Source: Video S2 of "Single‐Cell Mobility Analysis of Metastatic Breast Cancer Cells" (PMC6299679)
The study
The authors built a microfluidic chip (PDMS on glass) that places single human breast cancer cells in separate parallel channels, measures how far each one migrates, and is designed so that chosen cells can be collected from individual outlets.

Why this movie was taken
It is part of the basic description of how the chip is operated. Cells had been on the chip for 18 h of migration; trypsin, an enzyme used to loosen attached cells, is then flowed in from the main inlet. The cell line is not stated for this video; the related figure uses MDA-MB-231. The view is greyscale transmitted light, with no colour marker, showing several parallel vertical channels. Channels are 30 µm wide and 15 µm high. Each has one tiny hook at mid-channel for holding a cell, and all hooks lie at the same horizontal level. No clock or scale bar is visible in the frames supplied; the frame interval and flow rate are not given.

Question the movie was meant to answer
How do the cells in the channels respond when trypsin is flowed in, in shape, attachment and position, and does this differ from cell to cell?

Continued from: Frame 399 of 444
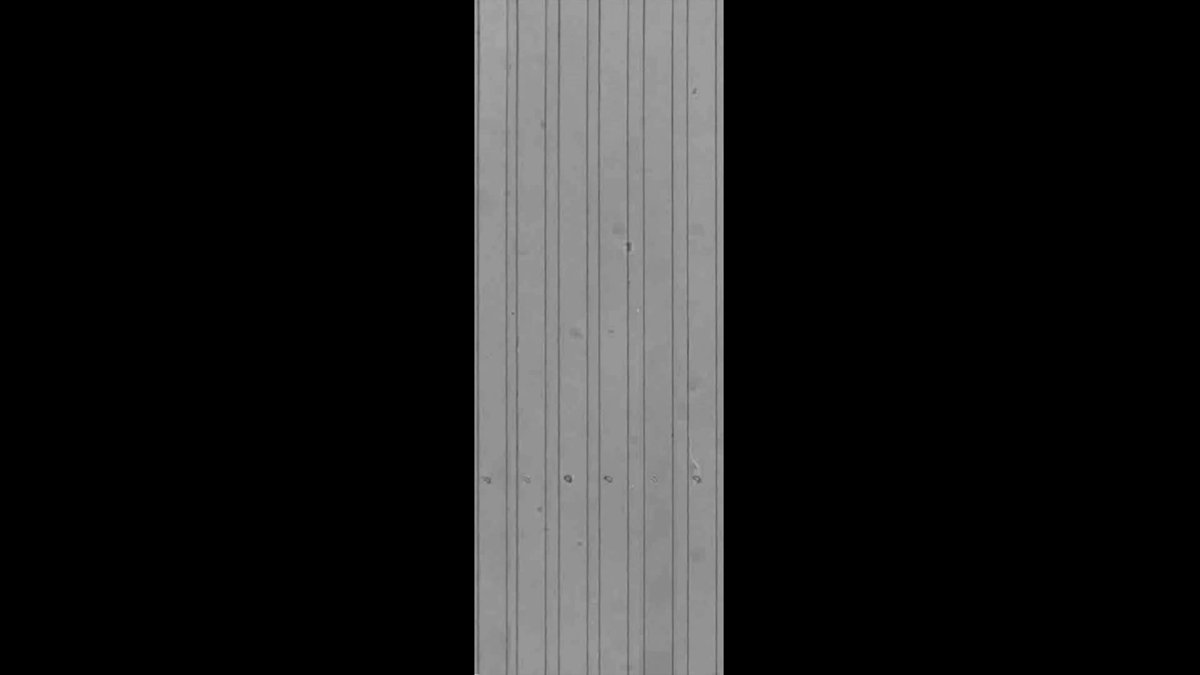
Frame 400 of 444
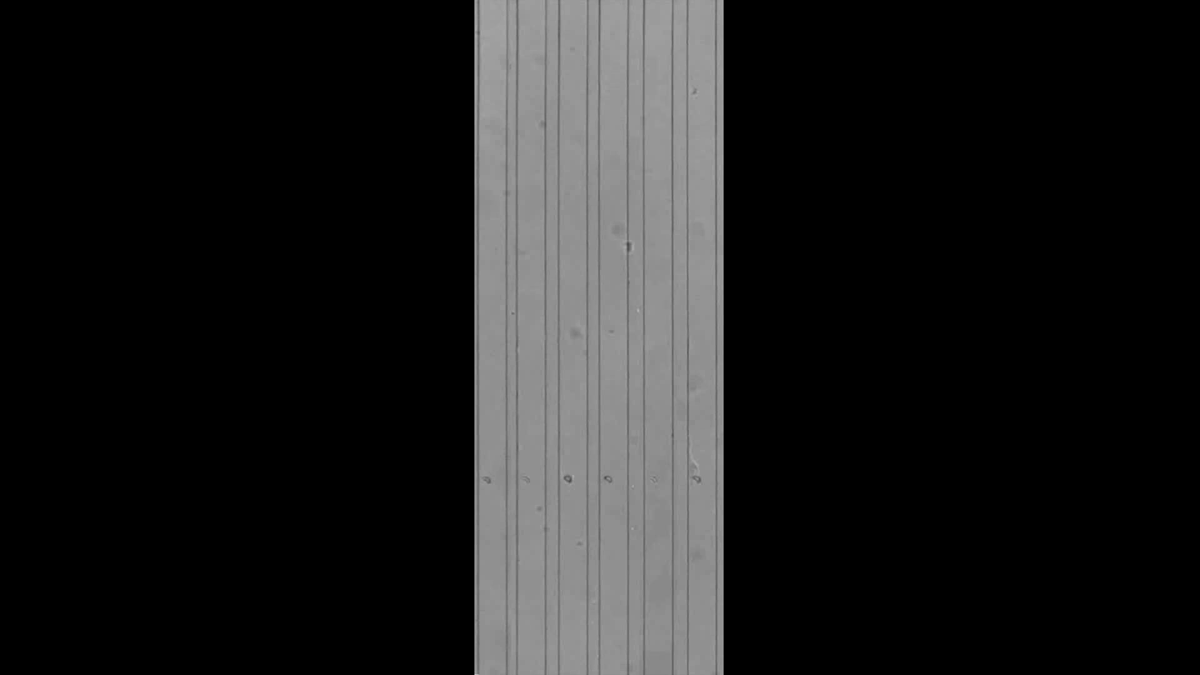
The sixth-channel cell, now the only one attached, keeps its hold over this single-frame step. With the image sharper, its pale edge can be followed as a continuous curve from the wall down to the hook, with some darker cell material still gathered beside the post. This weakens the earlier suggestion that the cell had been stretched to a thin strand. Much of that appearance probably came from lost fine detail, although some real thinning since the start cannot be excluded.

The cell still touches both wall and post, so the hook may be sharing the load with whatever adhesions trypsin has spared. That would offer a mechanical reason for its late survival, besides stronger adhesion or weaker local exposure. The third channel stays empty, with no obvious remnant where its cell lay, so that cell seems to have come away largely whole.

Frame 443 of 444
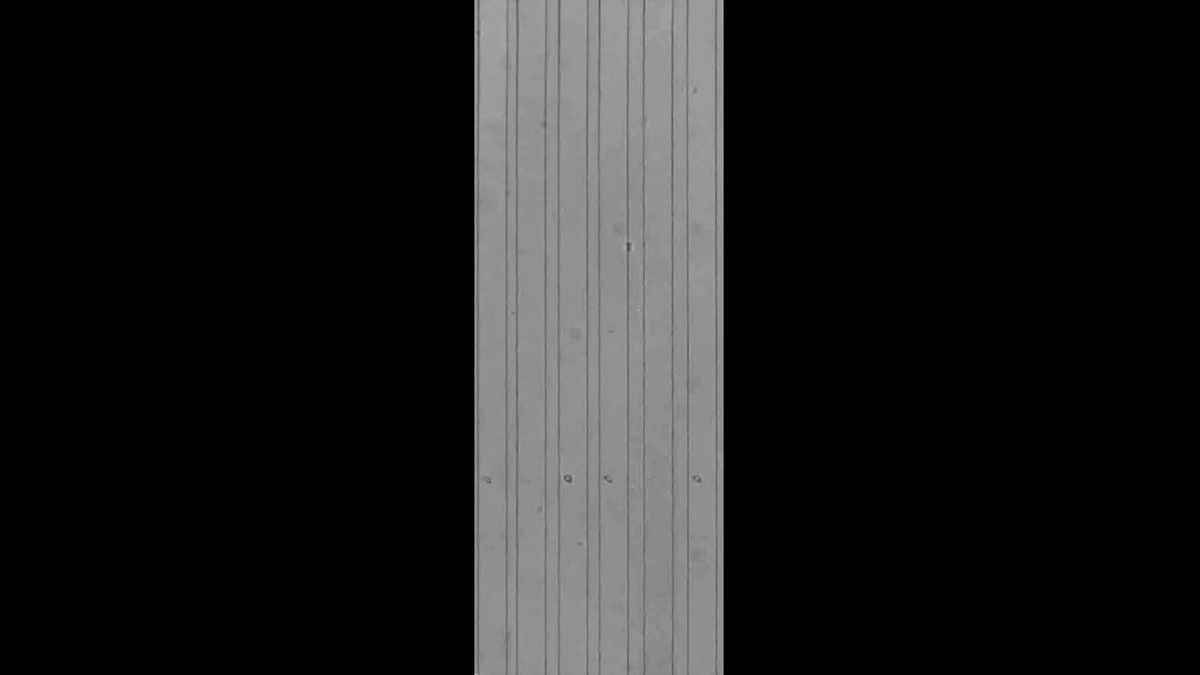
The sixth-channel cell, the last holdout, finally lets go, so all six channels are now empty of attached cells. Before it leaves, it begins to round: its sloping free edge, at first little changed, bulges about 3 µm farther into the channel and turns convex, and the body gathers into a more compact mass beside the post. Its thin tail on the wall still holds at first. Then, between one frame and the next, the cell is gone and the post is bare; its passage downstream is not seen. This fits trypsin thinning the contacts until the cortex can pull the body in, after which cortical pull and flow overcome the rest. In cultured cells, partial loss of adhesion itself triggers actomyosin-driven rounding that promotes further release [PMC10165398]. No obvious remnant stays behind, so it probably came away largely whole, although soft image detail could hide thin fragments.

The cells therefore all yielded, but at very different times: the compact second cell first, several spread cells soon after, and the third and sixth much later. Initial spreading alone does not predict that order. Epithelial cells under combined trypsin and shear behave similarly: rounded cells tend to come off most easily, yet size and shape predict adhesion strength poorly [PMC10557764]. Adhesion strength, support from the hook, and local enzyme or flow could each contribute, and this movie cannot separate them or show whether the released cells remain viable.

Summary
The cells, probably MDA-MB-231, hold to the channel surfaces through adhesions that balance actin-based cortical pull and drag. Trypsin should cut those contacts until the load exceeds what remains. With no clock, times are frame numbers. All six cells stayed attached and unmoved through frame 50. The compact second-channel cell then crept toward its hook, rounded and left at frame 81. The first slid off its wall and was gone by 89, and the fifth came off still elongated by 93. In that same burst the fourth peeled off its wall and caught on its hook by 98, still elongated. It crept slowly around the post, slipped free at 174 and was gone at 175. The third and sixth kept their wall contacts far longer. The third crept toward its hook from about frame 300, lifted its far end off the wall at 375 and was gone at 381. The sixth, touching both wall and hook, bulged into a more compact shape and was lost at 425. Long holding, a slow slip or partial rounding, then sudden loss fits contacts thinning until the last few fail together.

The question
The movie answers this largely. It clearly shows that all six cells eventually detach and leave, and that they differ widely in timing and manner (compare frames 1, 80, 94, 100, 174, 380 and 424). The second cell rounds most before leaving, the first shortens, the fifth leaves elongated, the fourth is caught on its hook while elongated, the third slips and peels, and the sixth rounds partly. Initial spreading does not predict the order: the compact cell left first, but spread cells left both early and late. In epithelial cells under trypsin and shear, too, rounded cells tend to come off most easily, yet size and shape predict adhesion strength poorly [PMC10557764]. Freed cells and passing streaks show that flow ran fast in several channels, but the cause of the differences remains open, because trypsin arrival, flow at each cell and adhesion strength are not measured. Absolute delays cannot be given without a frame interval, and some frames repeat.

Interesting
First, the fourth cell detached without rounding and stayed elongated on its hook while its thin end swung about 7 µm toward the wall (frames 101 to 163), before it was drawn around the post. Flow, a leftover contact or a weakly contractile cortex could keep it stretched. I am confident of the shape and the creep, not the cause. Stopping flow while imaging labelled actin and myosin, with and without myosin inhibition, would test this.

Second, five cells lay against the same side wall, the one nearer the hooks, while the second lay by the opposite wall and left first. In the paper's migration movie (Video S3) most cells also lie along the hook-side wall. Loading position or corner contacts could favour this wall. The pattern is clear, but six cells cannot link it to resistance. More cells, mirrored hooks and tracer beads to map flow would help.

Third, a dark spot remained where the second cell's trailing edge had been, after that cell left. It was already a nub at that edge beforehand, and may be a membrane fragment or debris the cell had covered; I am unsure. Membrane and integrin labels, imaged before and after release, would distinguish them.

